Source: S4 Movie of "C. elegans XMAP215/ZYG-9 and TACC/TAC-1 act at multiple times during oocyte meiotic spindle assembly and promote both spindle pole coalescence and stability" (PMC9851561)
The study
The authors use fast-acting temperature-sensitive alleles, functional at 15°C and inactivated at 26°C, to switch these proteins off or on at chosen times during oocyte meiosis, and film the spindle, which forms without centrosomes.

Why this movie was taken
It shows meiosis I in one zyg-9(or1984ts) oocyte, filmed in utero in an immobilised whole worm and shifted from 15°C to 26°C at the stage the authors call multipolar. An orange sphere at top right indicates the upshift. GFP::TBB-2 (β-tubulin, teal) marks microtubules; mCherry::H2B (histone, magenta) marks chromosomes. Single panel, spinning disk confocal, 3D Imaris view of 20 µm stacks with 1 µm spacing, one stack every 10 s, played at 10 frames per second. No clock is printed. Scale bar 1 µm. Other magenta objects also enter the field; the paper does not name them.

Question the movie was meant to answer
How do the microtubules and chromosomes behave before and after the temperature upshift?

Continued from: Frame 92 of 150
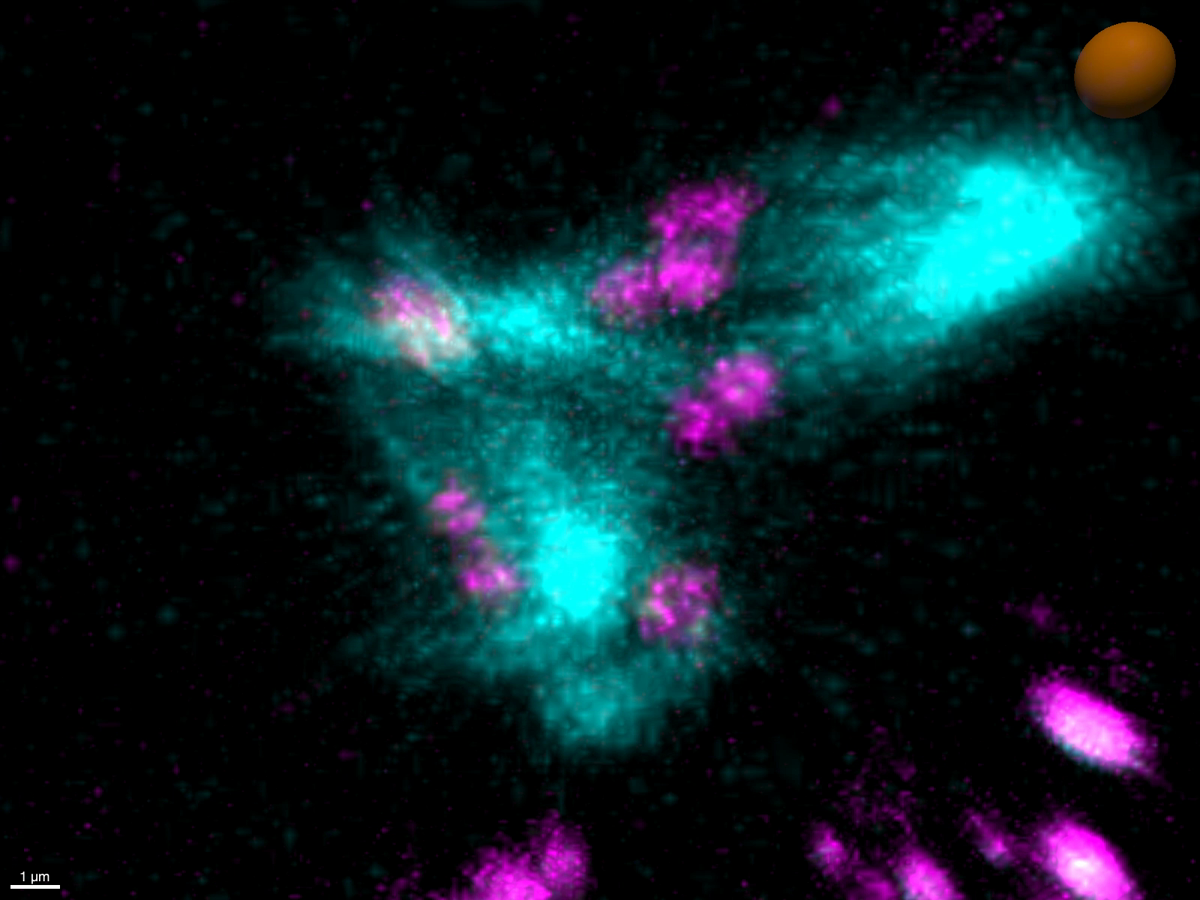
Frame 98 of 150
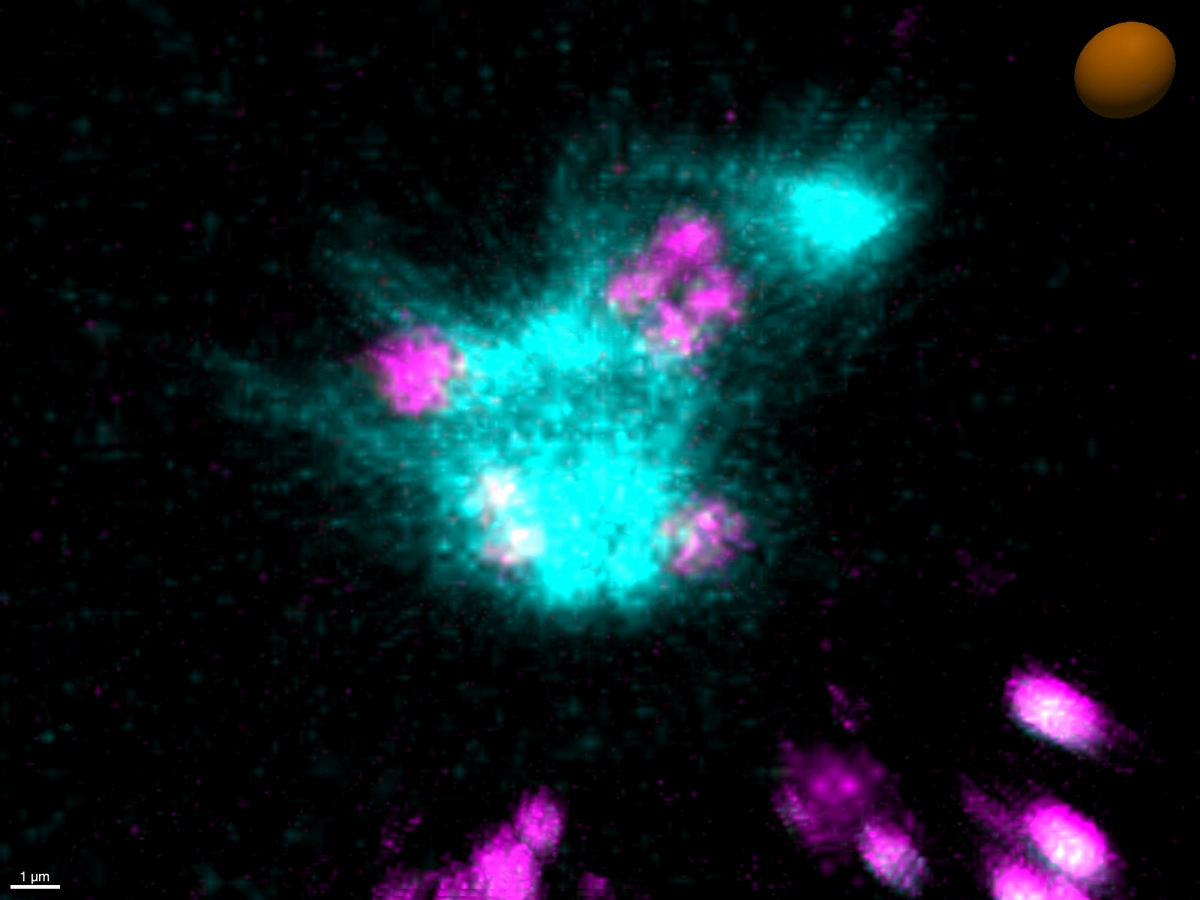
The oocyte is drawing its microtubules back inward and consolidating the larger mass, but still not making two poles. Over one minute, the weaker tail beyond the two-bivalent mass is drawn up into its bright focus, producing one broad, dense array and strengthening the case for local fusion. Meanwhile, the side pole shrinks to a compact focus and returns from about 6 to 3 µm from its bivalents, so its earlier extension was not lasting; changing tilt could explain part of both movements.

The three bivalents at the side pole draw together until they look like two parallel bodies pointing toward it, one of them unusually long, and then form a tighter cluster. Their combined H2B signal does not fall as they close up, so two of them are probably overlapping in this view. This fits local attachment along a pole axis without a shared plate. A bright microtubule bridge forms between this cluster and the isolated bivalent, beyond which the third arm frays into separate strands. About 9 minutes after upshift, crosslinking and focusing evidently persist, but without coordinated bipolarity.

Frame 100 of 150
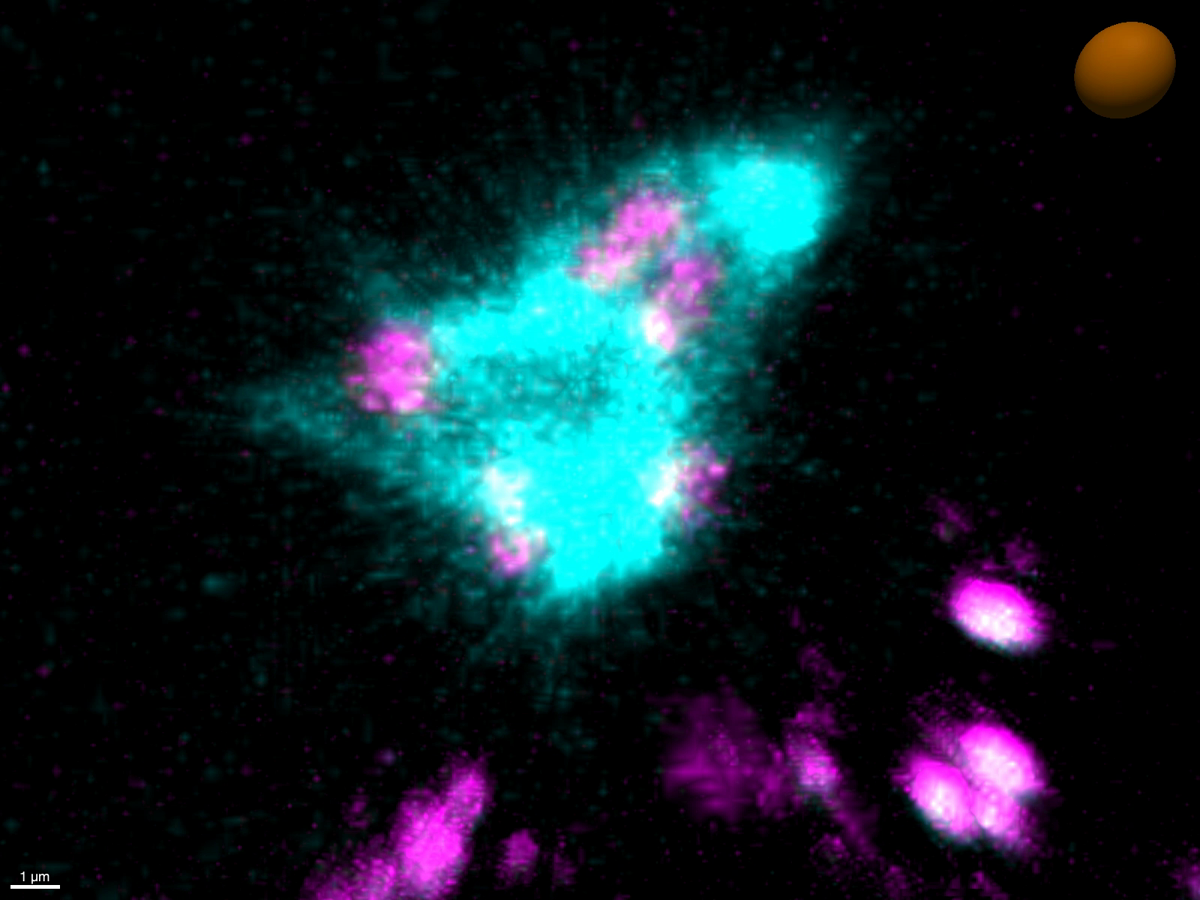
The oocyte is tightening its three-cornered microtubule array without removing a corner. Over 20 seconds, the side pole moves about 1 µm closer to its bivalents, and GFP::TBB-2 brightens along the bridge to the isolated bivalent and down toward the large mass, leaving a dimmer centre. The third arm's frayed strands gather mainly into one tapered extension. Motors and crosslinkers are probably bundling microtubules between the corners, although spindle tilt or a change in depth could add to the shortening and brightening.

The side-pole cluster opens into two H2B-marked bodies pointing roughly toward that pole, the larger probably holding two overlapping bivalents. With two bivalents at the large mass and one isolated, this accounts for all six. Links are strengthening, but the three directions remain.

The compact H2B-marked ovals nearby shift together by about 2 µm; their size suggests sperm nuclei, so spermathecal movement may be turning the oocyte.

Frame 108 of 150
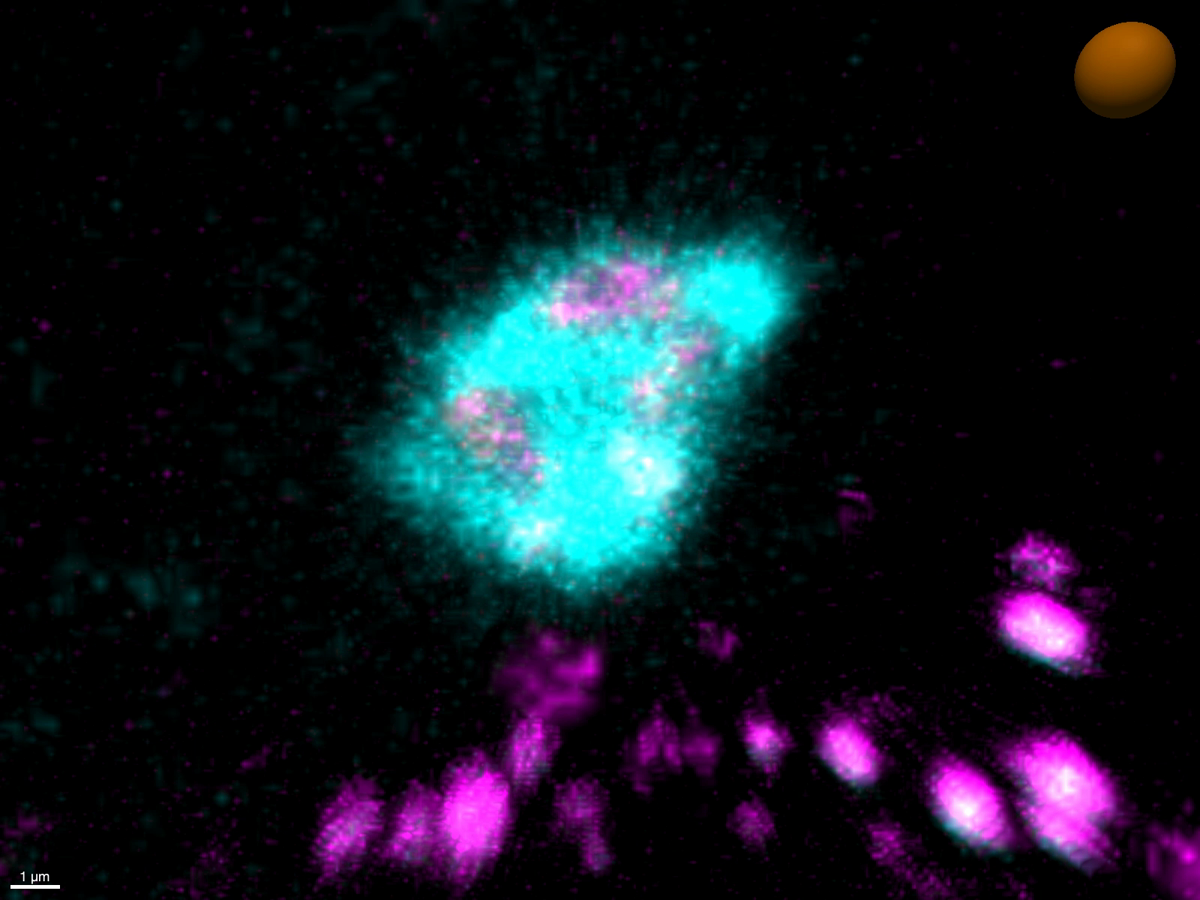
The oocyte is collapsing its three-cornered array into a compact, rounded mass, without first resolving it into two poles. Over 80 seconds, the array's longest span falls from about 13 to 10 µm, and the side pole and large mass draw from about 7 to 5 µm apart. The side pole briefly broadens before refocusing, while the third arm retracts to a blunt bulge. Its formerly isolated bivalent moves inward, elongates into two lobes and becomes surrounded by microtubules, while others blend into the bright tubulin signal.

Minus-end motors and crosslinkers are probably pulling the corners together while outer microtubules shorten. In normal *C. elegans* meiosis, the spindle also shortens before anaphase, so cell-cycle progression may be driving this about 11 minutes after upshift despite disordered poles. Tilt could contribute to the shortening. Bivalents still ring the mass with no shared plate, and no clear homolog separation is visible, so anaphase is not yet evident.

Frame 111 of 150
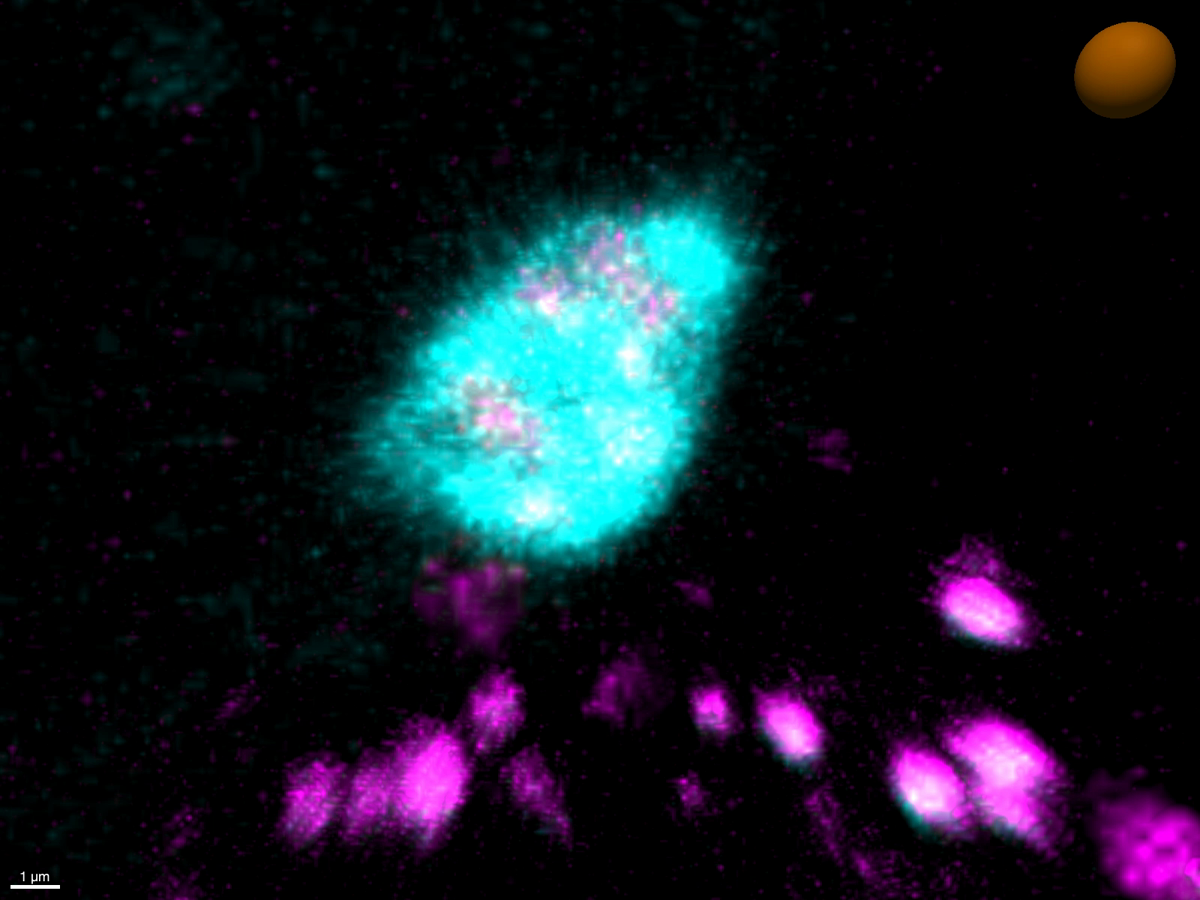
The oocyte's spindle mass has nearly stopped contracting and is instead smoothing its outline, still without becoming bipolar. Over 30 seconds its longest span stays near 9–10 µm, and the side pole remains about 5 µm from the large mass. GFP::TBB-2 fills in along the flank between them, so the side pole becomes a blunt cap continuous with the main body. Crosslinkers are probably packing microtubules into the remaining gaps, although a slight tilt could hide the notch. The third arm's bulge persists as a fainter shoulder.

Near the side pole, one elongated H2B-marked mass resolves into several patches arranged in an arc under the cap. Its neighbour on the third-arm side goes from elongated to rounder, most simply because it turned end-on. These patches do not move apart as two sets, so anaphase is still not evident. The spindle and nearby sperm-like nuclei shift together by about 1 µm, which points to tissue movement rather than spindle migration.

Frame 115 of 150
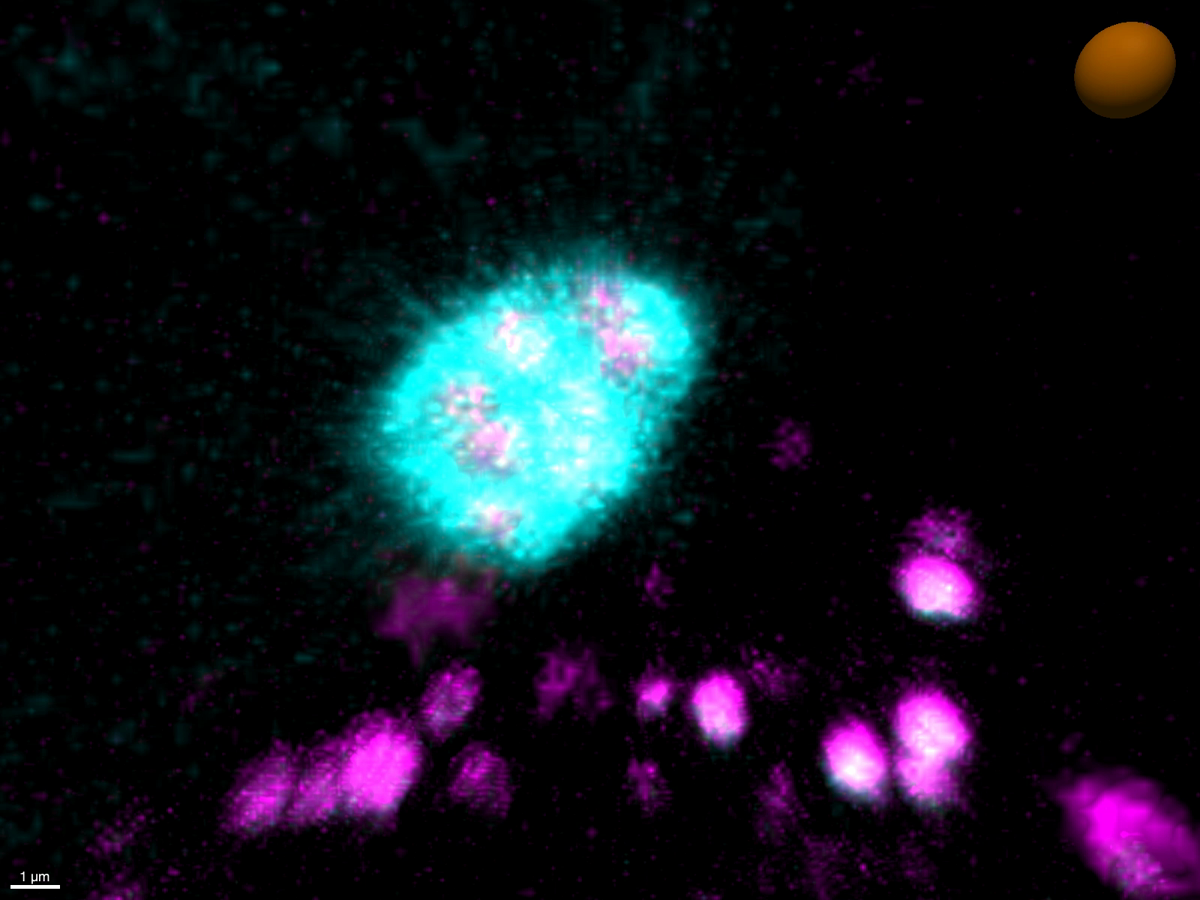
The oocyte is completing the collapse of its three-cornered array into a compact oval, still with no clear pair of opposing poles. Over 40 seconds the longest span shortens from about 9 to 7.5 µm, the side-pole cap is drawn into the body, and the third arm's shoulder largely disappears. Crosslinkers and minus-end motors are probably packing the remaining microtubules together as the outer ones shorten. This is consistent with the shortening that precedes normal anaphase, but the nearby sperm-like nuclei shift differently from the spindle, so some turning of the tissue may exaggerate the rounding.

The arc of patches beneath the cap separates into a two-lobed bivalent and a rounder neighbour, so it probably held two bivalents rather than one. The bivalent on the third-arm side also resolves into two lobes, which could reflect turning rather than homolog separation. The bivalents remain spread through the mass with differing orientations, so about 12 minutes after upshift the contraction has not produced a shared plate, and no coordinated anaphase is visible.

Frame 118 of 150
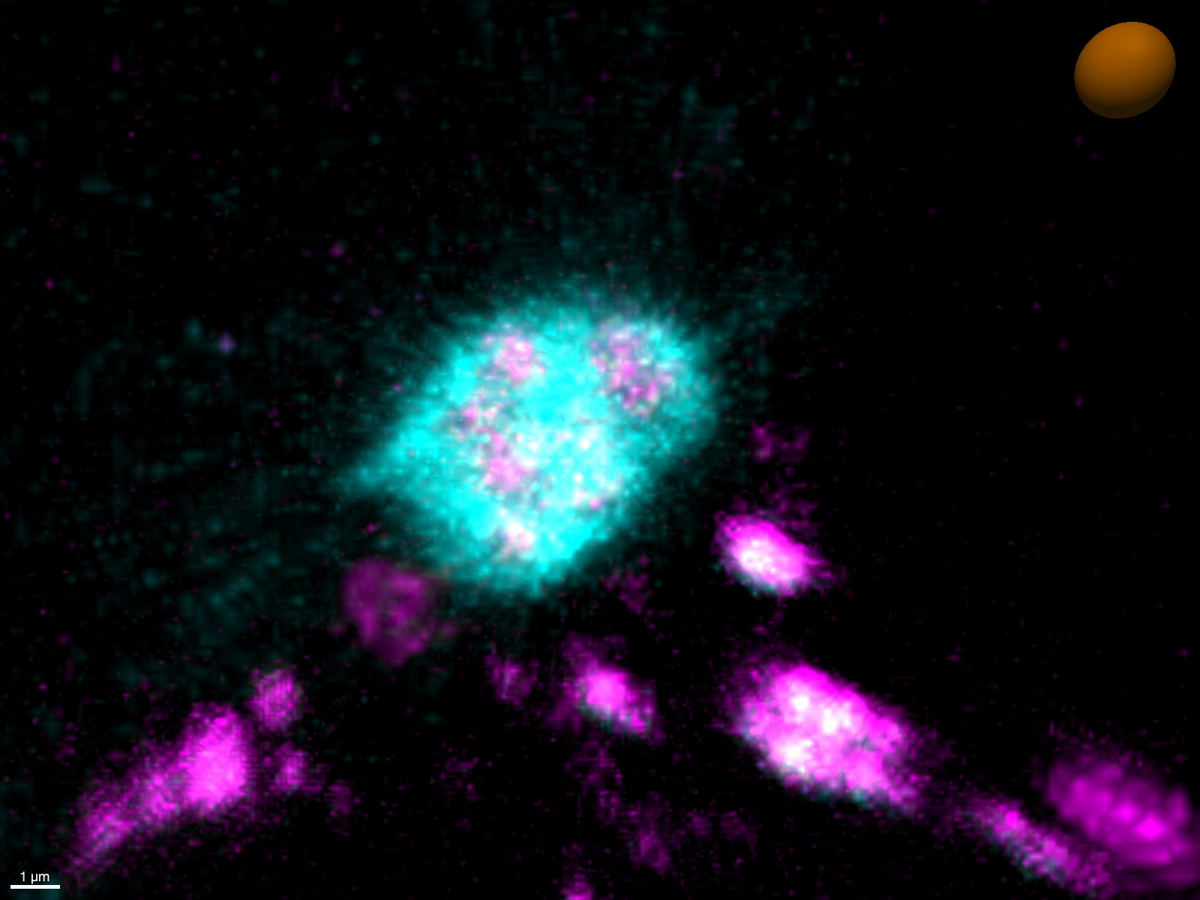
The oocyte's spindle has stopped shrinking and is starting to lose its smooth outline, without forming two poles. Over 30 seconds its span stays near 7.5 µm, while a blunt corner appears and sharpens to a point on the side where the third arm was drawn in. Faint microtubules reach outward there and beyond the former side pole. The contraction may therefore have packed the extra pole into the mass without fully dissolving it.

GFP::TBB-2 also dims across the mass, leaving the H2B-marked bivalents clearer. Microtubules may be disassembling as meiosis advances, but a change in depth could produce the same dimming. The sperm-like nuclei jump back and forth and finally smear together, so tissue movement could also distort the new corner.

The bivalents keep their relative positions, and the lobes of the one on the third-arm side show no sustained separation. About 12.5 minutes after upshift, there is still no shared plate or visible anaphase.

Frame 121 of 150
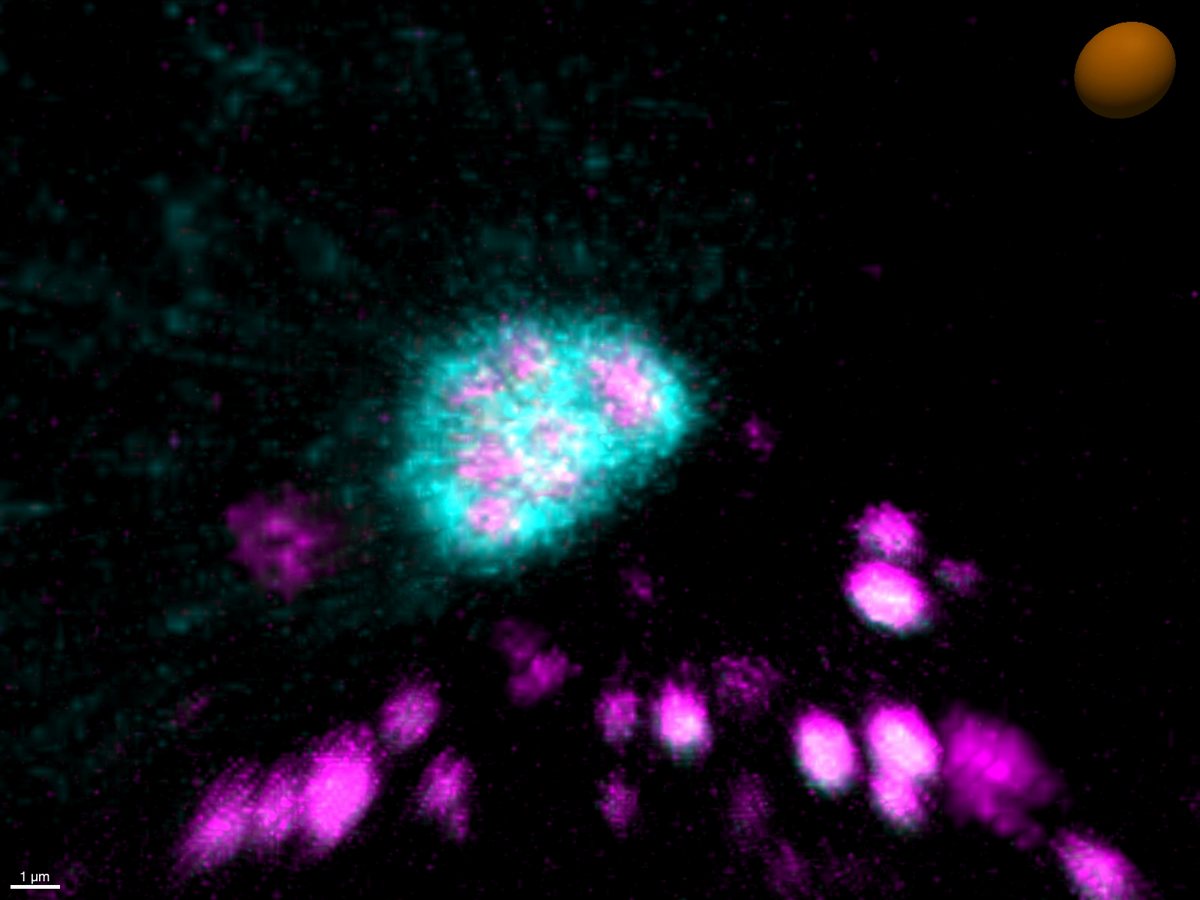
The oocyte's spindle is shortening again and thinning, still without a second pole. Over 30 seconds its span falls from about 7.5 to 6.5 µm, and GFP::TBB-2 dims further while the H2B-marked bivalents inside stay clear. Loss of both signals would be expected if the spindle had simply moved deeper, so net microtubule disassembly now looks more likely, as in the shrinkage around normal anaphase onset.

The pointed corner on the third-arm side is gone within 10 seconds, and the smeared sperm-like nuclei resolve again into separate ovals; the corner was therefore probably distorted by tissue movement, weakening my suggestion of a persisting extra pole. Instead, the end where the side-pole cap was absorbed gradually tapers around the chromatin that lay beneath that cap, so bundled microtubules left from the side pole may still be holding it there.

The other bivalents form a loose cluster across the broad end, with several patches now distinguishable. They do not part into two sets, so about 13 minutes after upshift the spindle is contracting without visible homolog separation.

